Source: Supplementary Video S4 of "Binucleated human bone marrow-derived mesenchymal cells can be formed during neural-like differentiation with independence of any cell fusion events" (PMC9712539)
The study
The authors culture mesenchymal stromal cells from the bone marrow of healthy human donors (passage 3-4), place them in a neural induction medium, and follow cell shape and nuclei by live imaging.

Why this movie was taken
It is part of the description of cell morphology in this medium. Cells sit on a collagen IV-coated surface. After 2 days in serum-free basal medium they received induction medium containing retinoic acid, dibutyryl cAMP, BDNF, GDNF and IGF-1. Cultures were transfected with histone H2B-GFP (a nuclear label), but the sampled frames show one greyscale, green-tinted transmitted-light panel, apparently phase contrast, with no obvious fluorescence. The white arrow is a pointer added by the authors. Images were taken every 30 min within the first 71 h after adding induction medium; the exact time span of this clip is not stated, and playback may include repeated or held frames. No clock or scale bar is visible in the sampled frames.

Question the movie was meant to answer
How do individual cells, and their relations with neighbouring cells, change over time in neural induction medium?

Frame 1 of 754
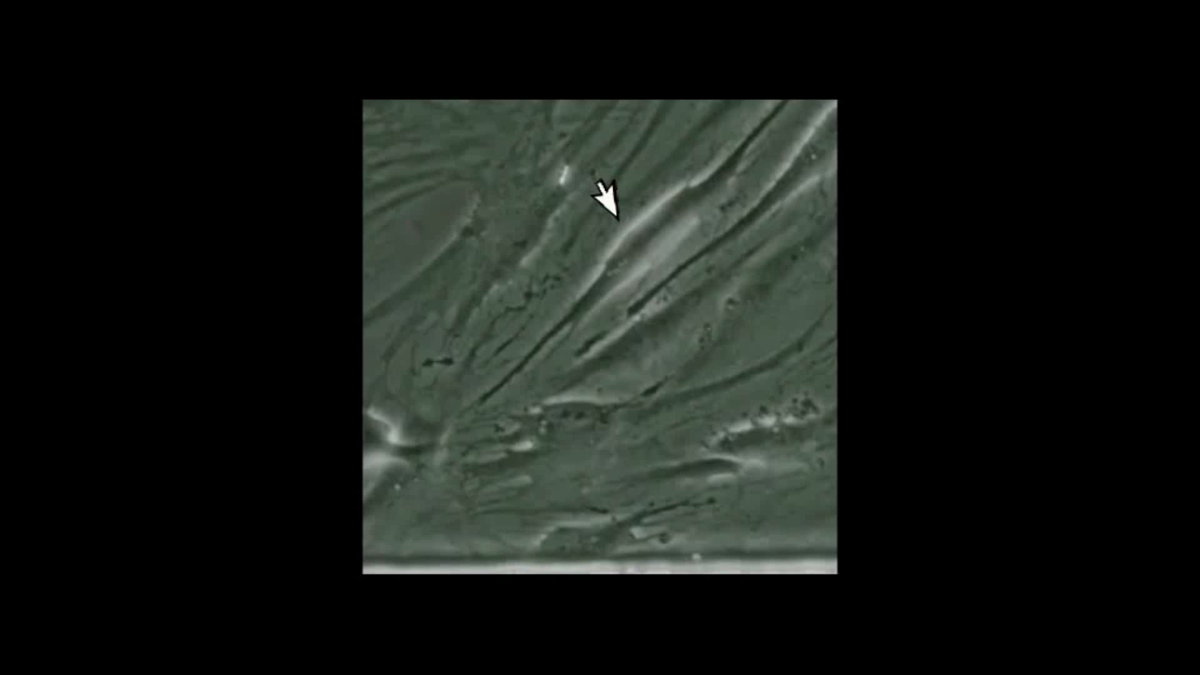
Mesenchymal stromal cells from human bone marrow normally live as flat, contractile spindles. Integrins grip the matrix, here collagen IV, while actin–myosin bundles pull against those grips and microtubules support the long axis. Crowded neighbours tend to align. The induction medium acts on this machinery: in other cultured cells, dibutyryl cAMP activates PKA and lowers RhoA-driven tension, so the cell body can draw in and leave thin arms. Retinoic acid works more slowly, through nuclear receptors that change transcription, and BDNF, GDNF and IGF-1 signal only where their receptors are present. The experiment asks whether cells take on neuron-like shapes, whether those shapes last, and how contacts with neighbours change.

At the start, the population is still mostly stromal in form: long, flattened cells lie side by side in a shared direction. The arrowed cell has a thicker body, edged by a phase halo, tapering into a long, straight process that runs along its neighbours. Some cells already differ: a few have thin, beaded or branched extensions, and one at the edge of the group is compact and strongly haloed, so probably contracted and raised. One frame cannot tell whether these arms grew out or remained after retraction, and shape alone does not show neuronal identity.

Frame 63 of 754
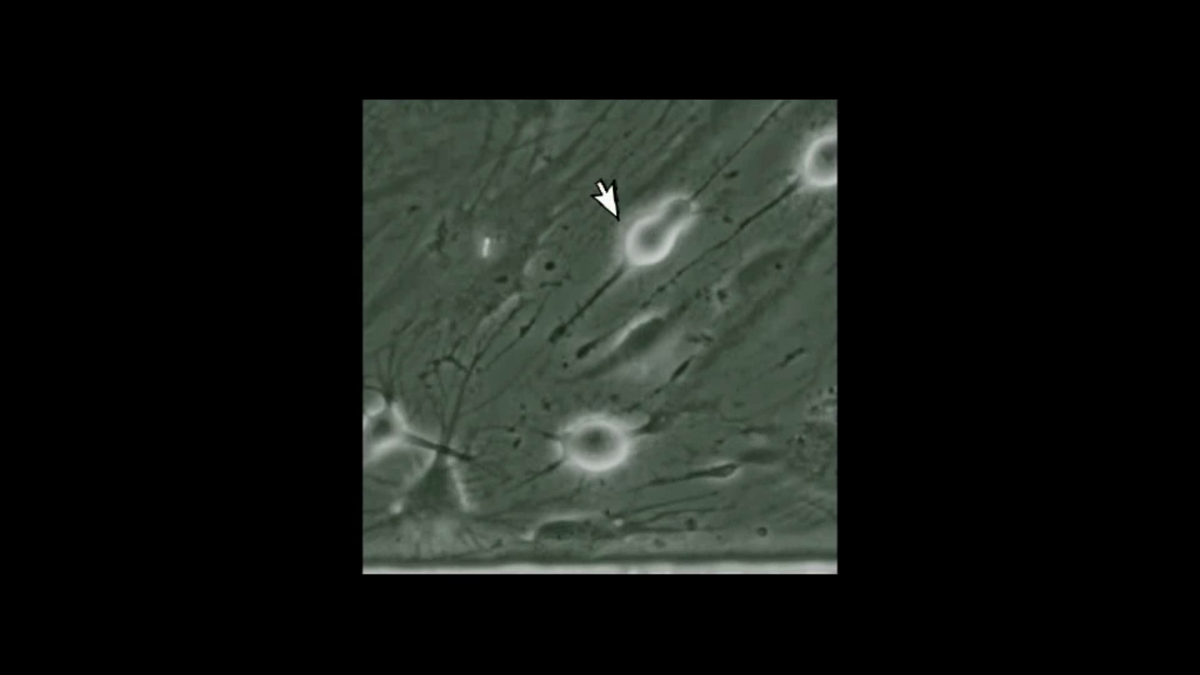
Several stromal cells are now pulling their cytoplasm into compact, raised bodies, and the arms they keep are mostly leftovers of the old spindle. This answers the earlier question for the arrowed cell: it shortens and thickens gradually, its halo brightening, while both ends thin into strands. Its lower process draws back toward the body, ending in a dark knob, so this is retraction rather than outgrowth. The neighbour farther along the same axis does likewise, leaving a thin, beaded strand.

The flat cell below collapses more abruptly, in about two imaging intervals, or an hour. Its thin sheet first pulls in as concave, bright-edged bays between dark anchored strips, then gathers into a smooth sphere with radial fibres and one thick tail. Such scalloping is expected when contractile cortex shortens between adhesions that still hold, so contraction and loss of adhesions probably act alongside any cAMP-driven relaxation. Mitotic rounding or early death remain possible, but no division is visible. Collapse is uneven: other cells stay flat, while the compact cell at the group's edge now has fine, fanned extensions and an arm that crosses the tip of a flat, triangular neighbour.

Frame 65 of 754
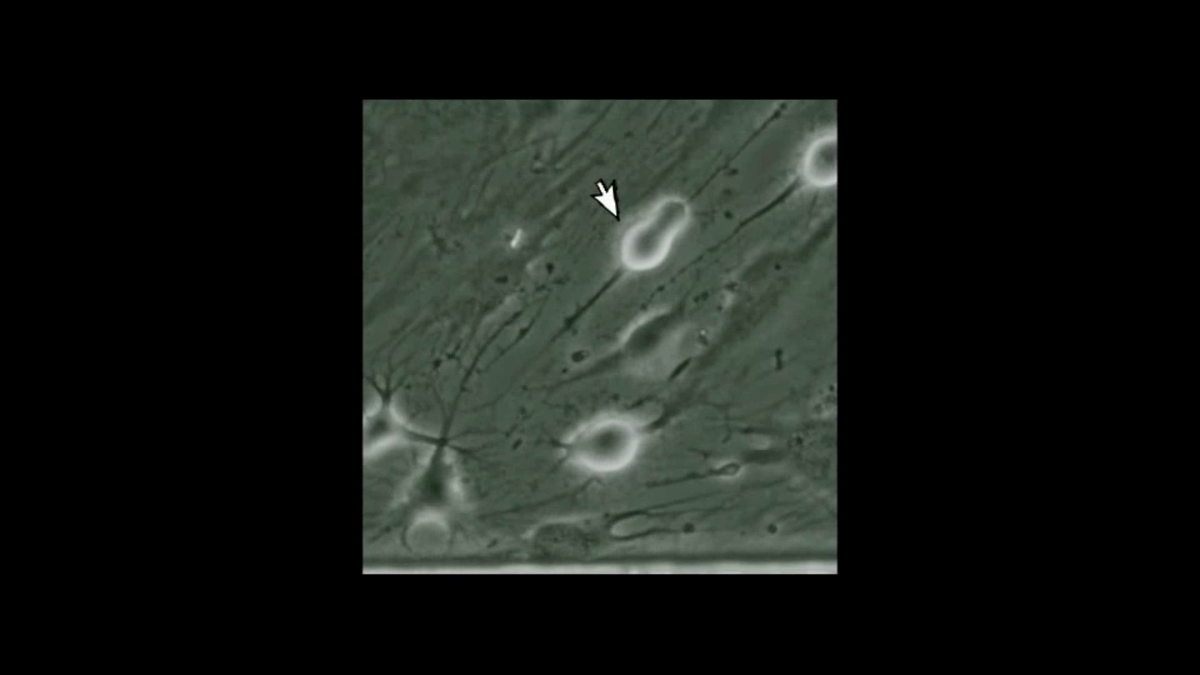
The flat triangular cell beside the compact edge cell now contracts most. Within one imaging interval its broad body draws into a narrower, thicker wedge below the crossing point, while its rear margin pulls in as a concave, bright-edged bay between two dark strips. Contraction is probably gathering cytoplasm along the cell's axis as the rear sheet loses grip between adhesions that still hold. The arm beyond the crossing becomes thicker and more defined. The contact itself persists, but whether it is a true junction or simple overlap cannot be judged.

The sphere becomes a teardrop and loses its lower-left strand, so its rounding is not a fixed end state. The flat cell between the sphere and the arrowed cell loses one dark arm, which is left as an isolated fragment. The arrowed cell keeps its two-lobed body. The knob on its lower process has moved closer, with a faint strand still beyond it, so my earlier "end" may instead be a swelling of cytoplasm sliding along a retraction fibre. No nucleus is resolved, so the two lobes are not evidence of division.

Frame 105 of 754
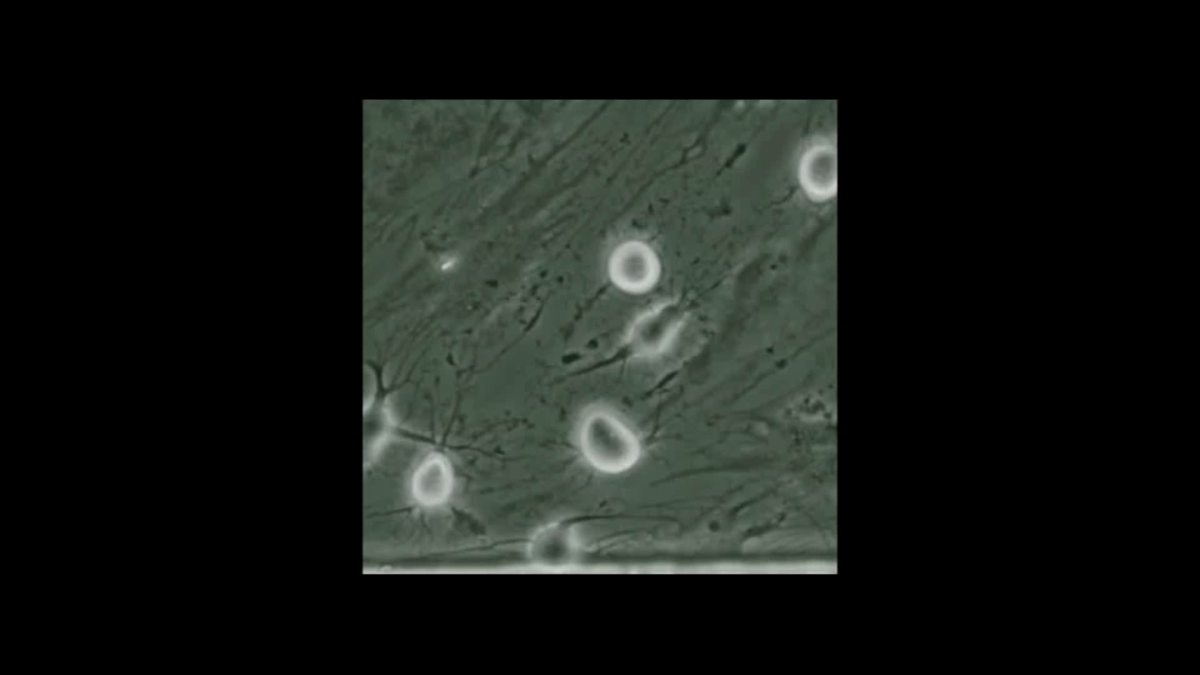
The cells are now losing their long arms and rounding up one after another, so in this interval the simplified spindle shape is a stage on the way to a sphere. The arrowed cell draws its upper lobe into the lower one, slowly at first, then snaps round. Its upper strand is lost, while its lower arm thins into a broken, beaded trail whose far end barely moves. Cytoplasm probably drains into the body under cortical tension, leaving membrane still stuck to the collagen.

The triangular cell hauls its rear margin forward, leaving dark, branched strips where it had been anchored, which fits sheet withdrawal between adhesions. Its body then rounds up away from the crossing, but branched threads remain there, so contact outlasts the spread shape. The lower sphere briefly keeps a thick tail, withdraws it, rounds again and becomes oval. The flat cell between the two spheres narrows but retains a tapered process, and a cell at the lower margin begins to gather into a raised body.

Staggered rounding without visible cleavage fits contraction and adhesion loss better than division, though early death remains possible.

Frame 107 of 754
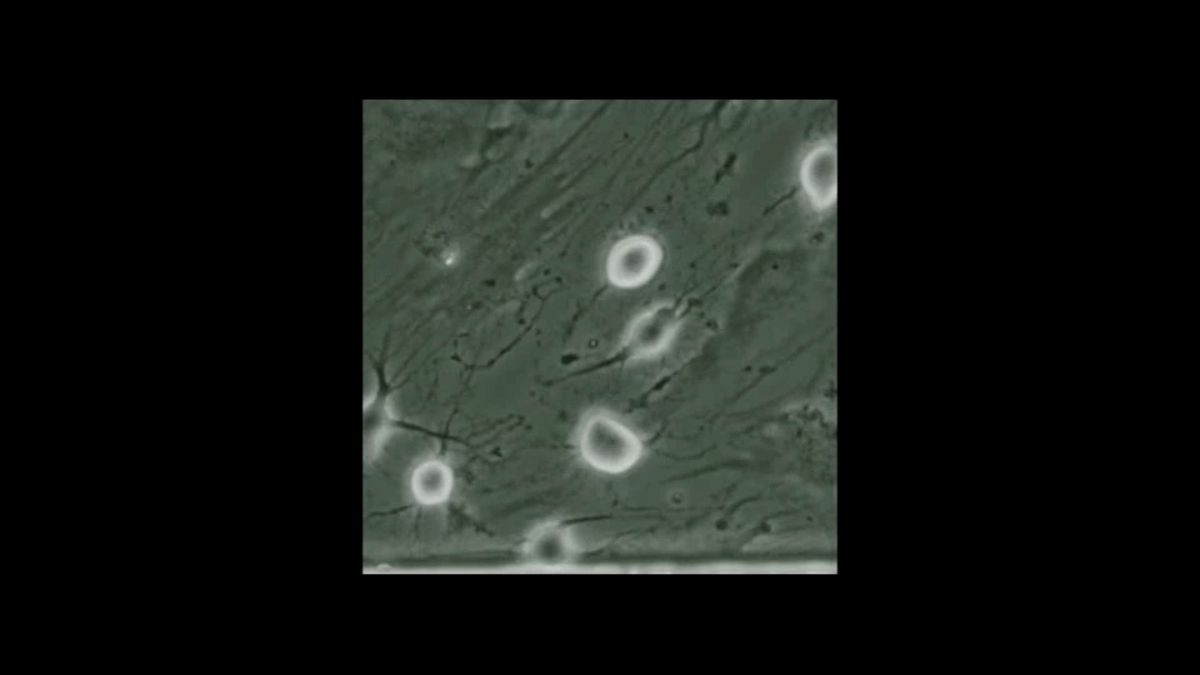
The round cells stay mechanically active: cortical tension and the few remaining attachments keep reshaping them without any visible respreading. The formerly triangular cell completes its rounding as its teardrop tip withdraws from the crossing, leaving a thin tether. The compact edge cell's arm now looks like one darker process running through and past that point. It may have grown, or may simply be clearer now that the overlapping threads have thinned, so the earlier branching probably included both cells' arms.

The arrowed cell goes from round to oval along the line of its lower strand. The sphere farther up the same axis becomes a teardrop, with a darker strand lying off its near side, so residual adhesions may be pulling on both. The narrowed cell between the spheres keeps its tapered process and shows short, forked projections at its opposite end, but these could be retraction remnants.

The broad cell beside it stays flat, its margin now sharper, so rounding is still not universal. No cleavage or fragmentation is visible.

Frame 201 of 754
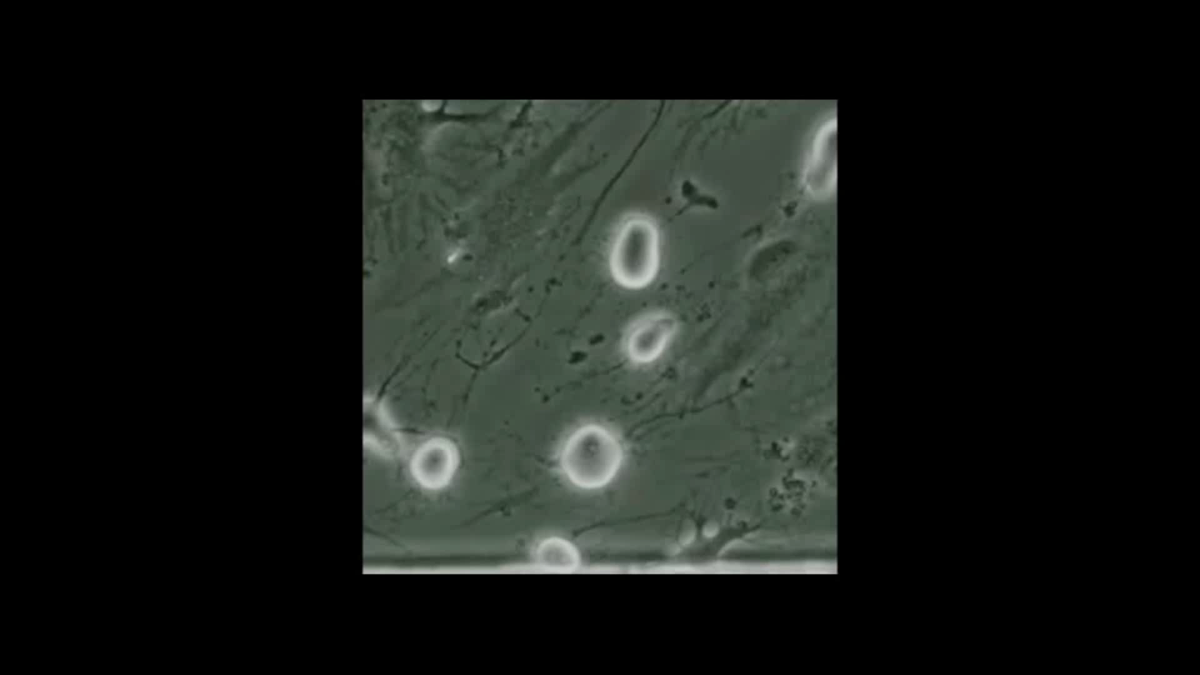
The rounded cells stay alive-looking and pliable, keeping intact bodies while they give up the old arms and contacts that tied them to their surroundings. The formerly triangular cell is still tethered at first, then frees itself and wavers between oval and round. The compact edge cell's arm stretches past it, ends briefly in a knob, then largely withdraws, so the contact I called persistent does not last.

The arrowed cell quickly lengthens into a waisted bean, then slowly smooths to a broad oval. No furrow completes, so this is not division. Cortical reshaping could explain it, but in similarly induced, nucleus-labelled cultures the nucleus itself moves and pushes out such lobes (PMC10848534), and no nucleus is visible here to decide. The narrowed cell rounds up as its tapered process breaks into beads.

The large sphere stays round but gains short strands on one side that soon mostly disappear, and a branched strand becomes clear on the other. These may be new protrusions, though neighbouring processes or remnants are possible. Meanwhile, a long thin process running in from beyond the field becomes distinct, and a flat cell at the lower margin begins contracting, its edge drawn into bright bays between dark arms.

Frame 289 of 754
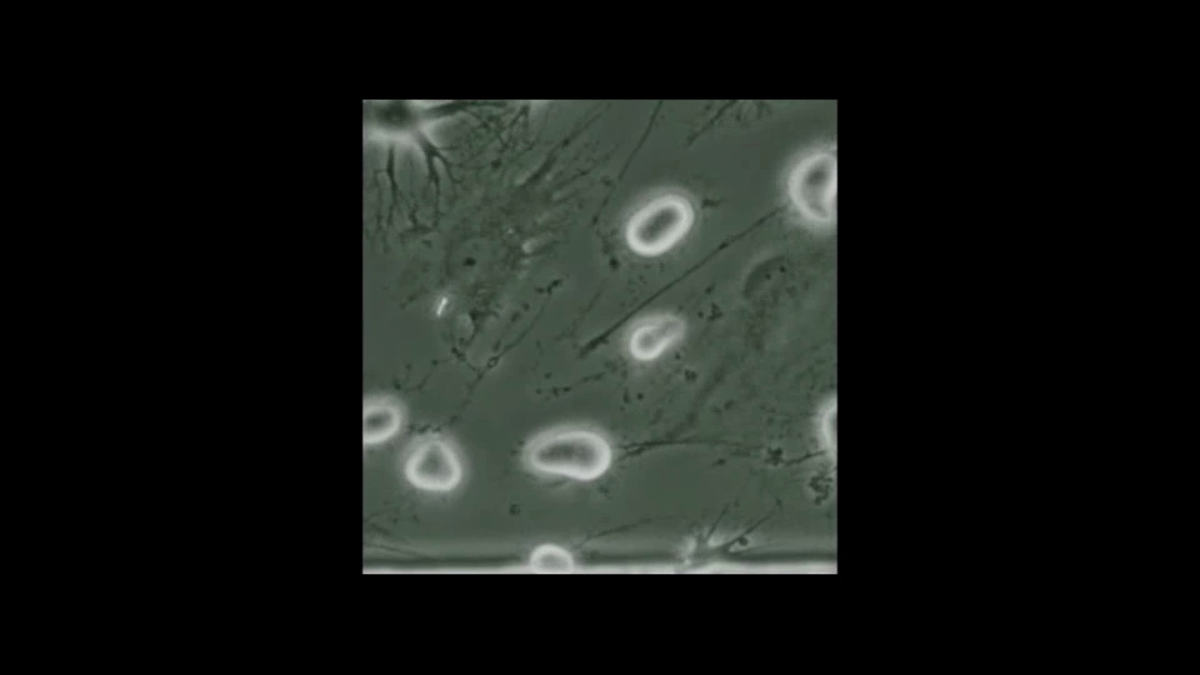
The cells are now mixing retraction with renewed extension. A long, straight process reaches from the rounded cell farther up the arrowed cell's axis, past the narrowed cell. It begins as a faint, beaded track, quickly lengthens and thickens toward a dark tip, then barely advances. Microtubule-supported outgrowth could explain this, but so could cytoplasm refilling an old retraction fibre, since the track and dark fragments near its later tip were already there. Its presumed parent bends into a waisted, then cup-like body without dividing.

At the corner of the sheet, a previously flat cell gathers a dark hub with thick, branching arms. These probably emerge as lamella withdraws between adherent strips, so this arbor need not be newly grown. The lower-margin cell does the same on a smaller scale: its bright bays deepen until only branched arms remain. The compact edge cell also draws into a free, rounded body.

The large sphere stays round, then abruptly elongates in line with its branched strand, which now reaches toward another rounded cell, though a connection is unproven. The arrowed cell shifts slightly, rounds briefly and lengthens again, so rounding is reversible.

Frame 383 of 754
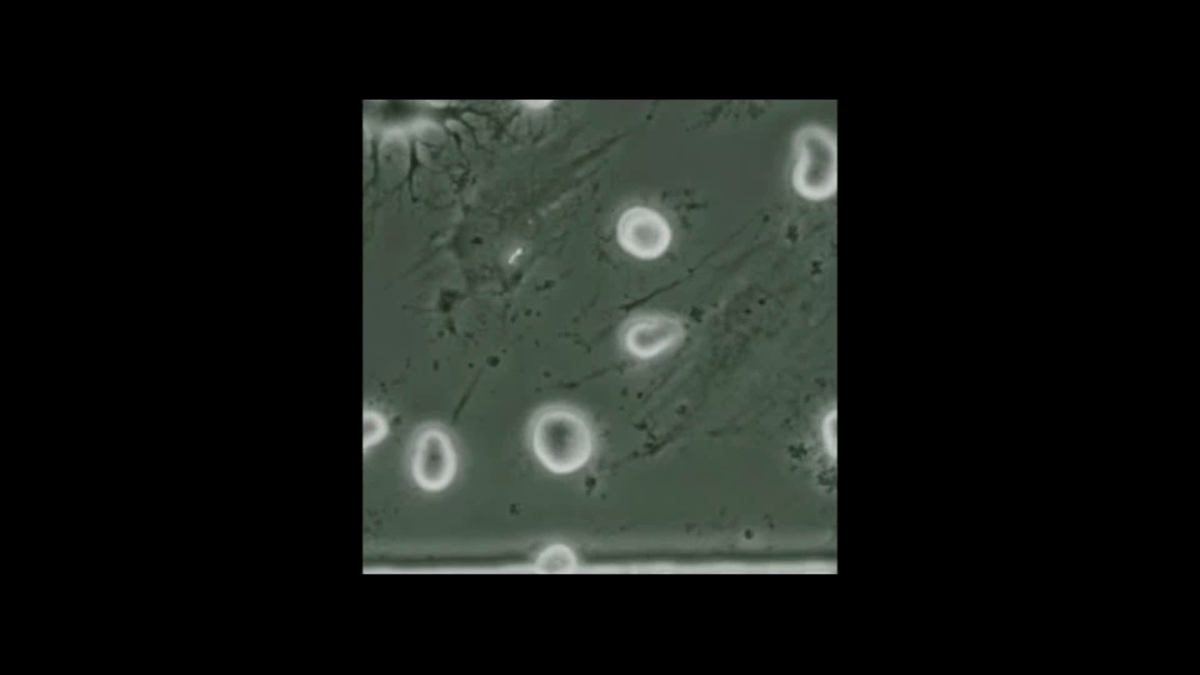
Retraction now outweighs the renewed extension, and most arms prove temporary. The long process beside the narrowed cell changes little at first. Its dark end segment then draws back toward the presumed parent, leaving faint, beaded strands. This favours cytoplasm moving along an older adherent track, although true outgrowth followed by retraction remains possible.

The large sphere's branched strand briefly thickens, then breaks up. The cell slowly loses its bean shape, then rounds, so any link to the neighbouring rounded cell does not last. The arrowed cell rounds, briefly pushes out an overlapping second lobe, then rounds again with a brighter interior that suggests greater height. Such a short-lived lobe could be cortical, or could be a moving nucleus, as labelled cells in this medium show (PMC10848534); mitosis or early death cannot be excluded.

The triangular rounded cell quickly becomes oval as its branched strand fades. A dark segment later appears below a stationary knob and shifts toward the body, probably cytoplasm draining back, though regrowth is possible. The corner cell's arbor shortens, and the lower-margin arms disappear. The broad cell beside the narrowed one stays spread, so responses still differ between neighbours.

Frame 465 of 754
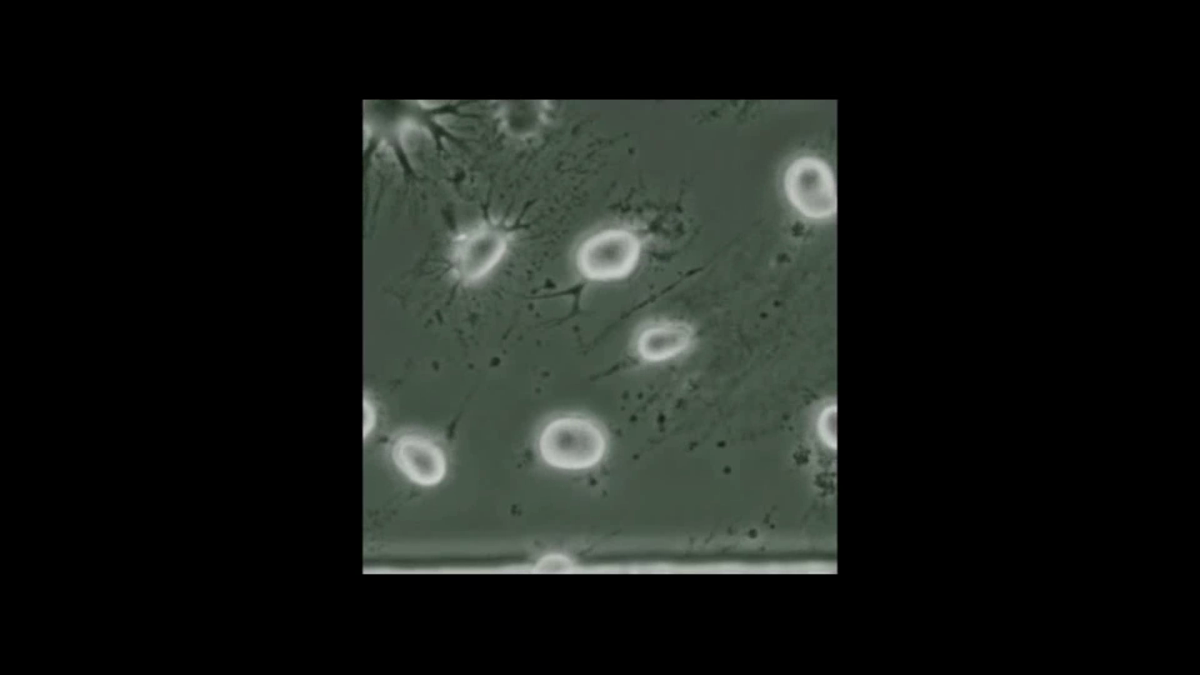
Rounding has spread to another flat cell, while the arrowed cell shows the clearest sign so far that a rounded cell can rebuild an arm. The flat cell between them and the corner first forms scalloped edges between anchored strips, then abruptly gathers into a compact body ringed by radial fibres. Its lamella probably withdraws between persistent collagen adhesions, as suggested for the corner cell, so these spokes look like remnants rather than new neurites.

The arrowed cell loses its bright interior, elongates, dents briefly and rounds again without dividing, weakening the case for mitosis or early death. A thin process then appears on its side facing the newly contracted cell, thickens and forks, with one branch lengthening. Actin and microtubules could drive such outgrowth, though dark fragments already there allow refilling of an old track; no contact with the neighbour is proven.

The long process beside the narrowed cell fluctuates without lasting advance, and the broad cell's lower edge fragments although its sheet stays spread.

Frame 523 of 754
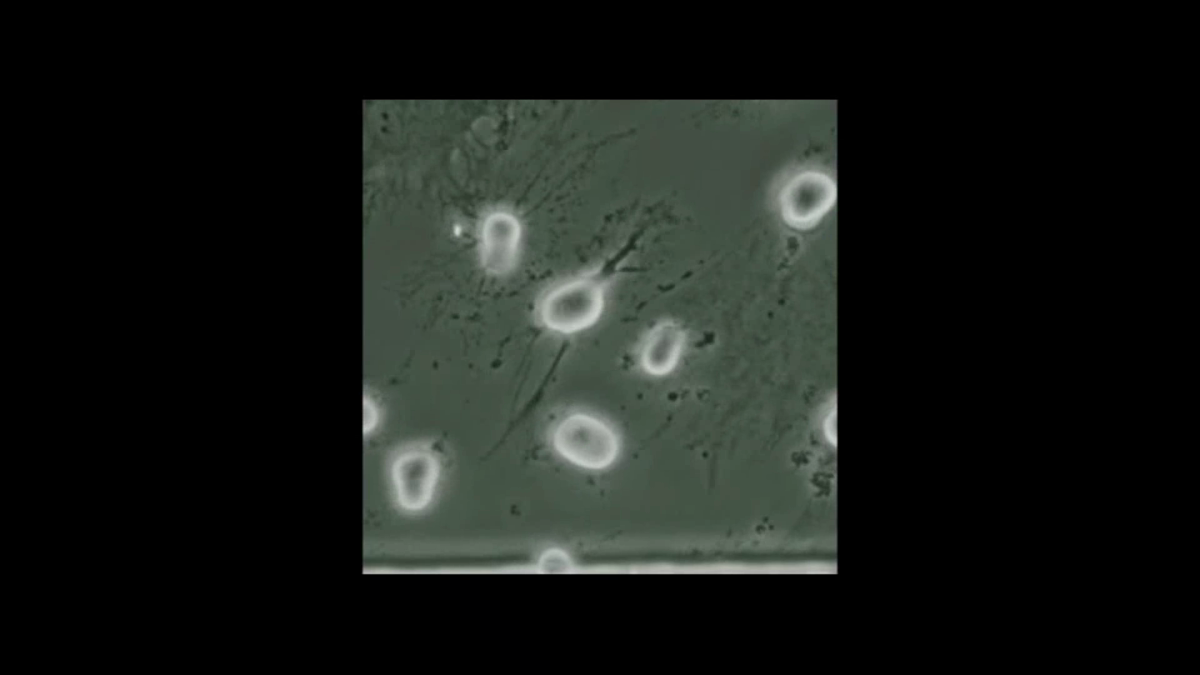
The arrowed cell is now moving as well as changing shape: its rounded body shifts about one body length along the arm it rebuilt. The branch facing the newly contracted neighbour thins and is lost, while the other lengthens steadily, forks again and swings past the large sphere's flank, ending as one dominant process with a dark swelling. It crosses largely clear substrate, which favours true outgrowth over the track-refilling I suggested earlier. A branched arm also thickens at the opposite pole, leaving the cell bipolar. Adhesions along the leading arm probably hold while actomyosin pulls the body forward. Migrating neurons advance similarly, but stromal cells can too, so this does not establish neuronal identity.

The corner cell's dark hub and arms give way to a thin, granular sheet, probably as lamella refills the gaps, so even the arbor state seems reversible, although its body may have left the field. Meanwhile, the newly contracted cell loses its spokes, and the long process beside the narrowed cell breaks into fragments.

